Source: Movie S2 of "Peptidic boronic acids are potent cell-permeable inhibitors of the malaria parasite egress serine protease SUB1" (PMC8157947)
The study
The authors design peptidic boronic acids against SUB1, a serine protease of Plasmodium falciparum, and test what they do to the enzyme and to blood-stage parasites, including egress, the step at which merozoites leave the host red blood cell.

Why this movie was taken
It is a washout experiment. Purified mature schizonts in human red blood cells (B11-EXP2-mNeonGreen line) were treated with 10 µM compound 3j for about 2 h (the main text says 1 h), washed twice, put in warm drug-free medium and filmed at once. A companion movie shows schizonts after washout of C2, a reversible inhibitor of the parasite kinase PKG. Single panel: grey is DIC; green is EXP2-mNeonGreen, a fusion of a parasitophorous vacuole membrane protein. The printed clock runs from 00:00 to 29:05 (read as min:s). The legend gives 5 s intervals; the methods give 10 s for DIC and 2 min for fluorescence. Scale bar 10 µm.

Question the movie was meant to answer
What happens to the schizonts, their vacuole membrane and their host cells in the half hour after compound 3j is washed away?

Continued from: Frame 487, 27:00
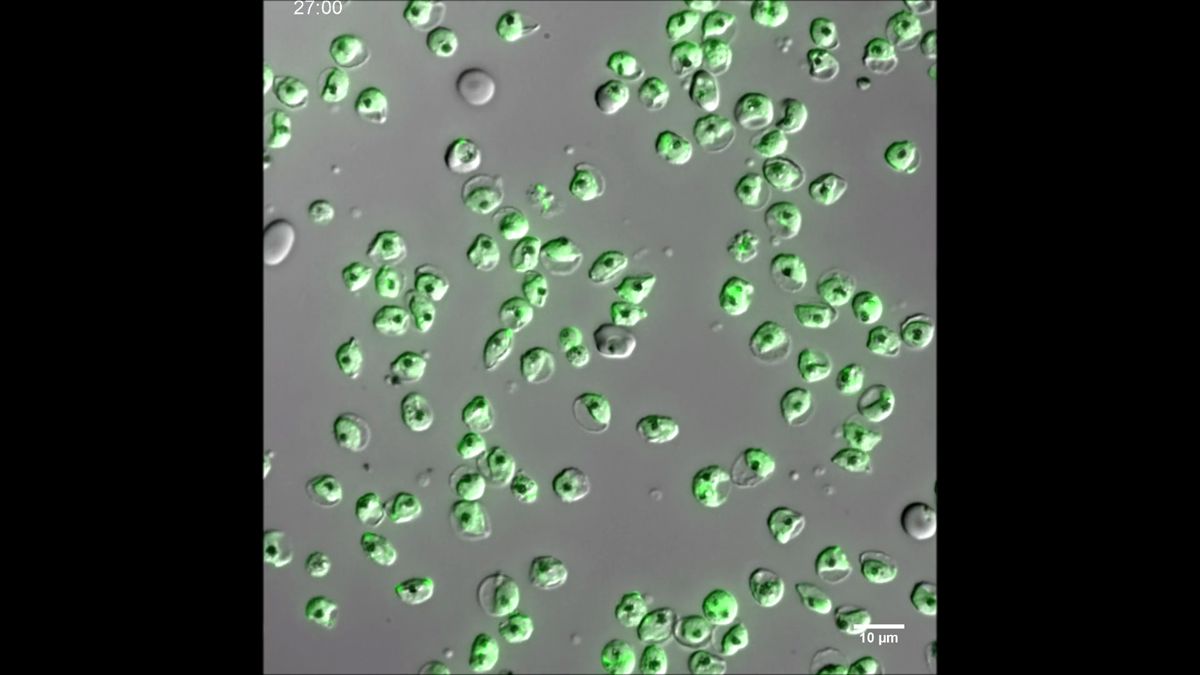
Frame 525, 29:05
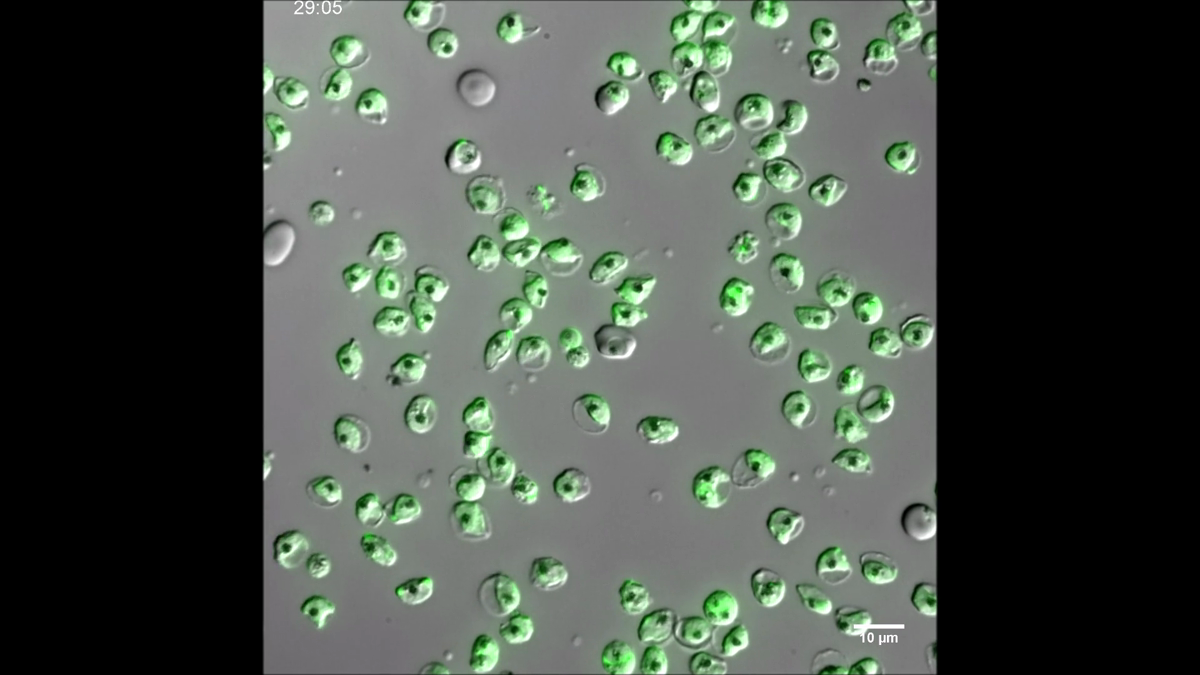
The schizonts end the half hour still arrested before egress: I can follow none through rupture, and no merozoites scatter. EXP2 still outlines sharp vacuole edges against host cytoplasm in stationary cells, so the block acts before visible vacuole breakdown. In other work SUB1 is essential for vacuole membrane rupture itself (PMC8167364), whereas loss of its substrate SERA6 lets the vacuole break but leaves the red cell closed, so the arrest point fits SUB1.

One schizont gives a clean control for shape. It goes from round to jagged by 27:45, back to round by 28:05, then jagged and tapered again by 28:45, keeping its label throughout. Turning explains that reversal; egress, a one-way process, does not. A large pale host stays nearly circular while its vacuole shifts from one side toward the centre and looks softer, probably tilting. The knobbly cluster still holds together.

The simplest reading is that 3j remains on SUB1 after washing, through slow dissociation of its boronate bond or drug retained in the parasite. The companion C2 movie, in which many schizonts burst from about 06:30 onward, argues against washing or normal delay as the cause. Neither movie measures SUB1 activity, so 3j toxicity or another target remains possible.

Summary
Each mature schizont is a nest of compartments: merozoites inside a vacuole membrane marked by EXP2-mNeonGreen, inside the remaining host red cell. From other work, PKG triggers SUB1 release into the vacuole. SUB1 processes its substrates, the vacuole membrane breaks, and the red cell membrane then ruptures, scattering merozoites (PMC8167364).

Here the sequence did not visibly advance. From 00:00 to 29:05, no schizont that could be followed ruptured. Stationary cells kept the same labelled vacuole boundary beside pale host cytoplasm, including a straight-edged vacuole and a wrinkled host matched at 02:00, 09:50, 18:05 and 29:05. In the companion movie after C2 washout, schizonts burst from about 06:30, and almost half of the labelled bodies counted at their peak were gone by about 24 minutes.

Drifting schizonts switched between spindle and disc, often reversibly (05:05, 09:50, 28:05–28:45), as turning flattened cells would. Apparent EXP2 escape at 01:30 and 10:00 was a DIC–fluorescence mismatch, probably at short breaks in recording, so the clock slightly understates elapsed time. Vacuoles that looked loosened at 09:20 and 14:25 regained compact shapes. A knobbly cluster and a ragged remnant, probably broken before filming, stayed together, and small loose bodies mostly came into focus or drifted in.

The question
After 3j washout, the followable schizonts stayed arrested for 29 minutes, with EXP2-marked vacuoles and host cells intact. The movie answers this descriptive question clearly: stationary cells compared at 02:00, 09:50, 18:05 and 29:05 show it best. Drifting cells that left the field remain unknown, and small membrane leaks could go unseen.

It only partly answers why. Persistent SUB1 inhibition fits, through slow release from the enzyme or drug retained in the parasite, and arrest before vacuole rupture is what SUB1 loss would give. The C2 movie makes washing or normal delay an unlikely cause. Neither movie measures SUB1 activity or viability after 3j, so toxicity or another target could also block egress.

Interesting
First, a knobbly cluster, probably merozoites with EXP2-positive remnants, holds together from about 01:20 to 29:05, whereas clusters released in the C2 movie commonly spread within a minute or two. Merozoites may be incompletely separated, tethered because surface-protein processing failed, or trapped in partly ruptured membranes, as happens transiently in parasites lacking SERA5 (PMC5500368). I am moderately sure of its identity and unsure of the cause. Electron microscopy, MSP1 cleavage assays and a vehicle control would help.

Second, some large pale hosts stay nearly circular while their vacuoles remain closed, one from about 14:25 to 23:20. Host rounding may be separable from vacuole rupture, or these cells may simply lie face-on or be osmotically swollen. My confidence is low. Three-dimensional imaging of a red cell membrane dye, with and without PKG and SUB1 inhibitors, would test this.

Third, hosts differ widely in remaining cytoplasm, and some vacuoles have strikingly straight edges. This variation is clear; it could reflect parasite age, haemoglobin loss or mechanical constraint by the host membrane. Tight synchronisation, haemoglobin absorbance imaging and a membrane-impermeant dye could separate these.

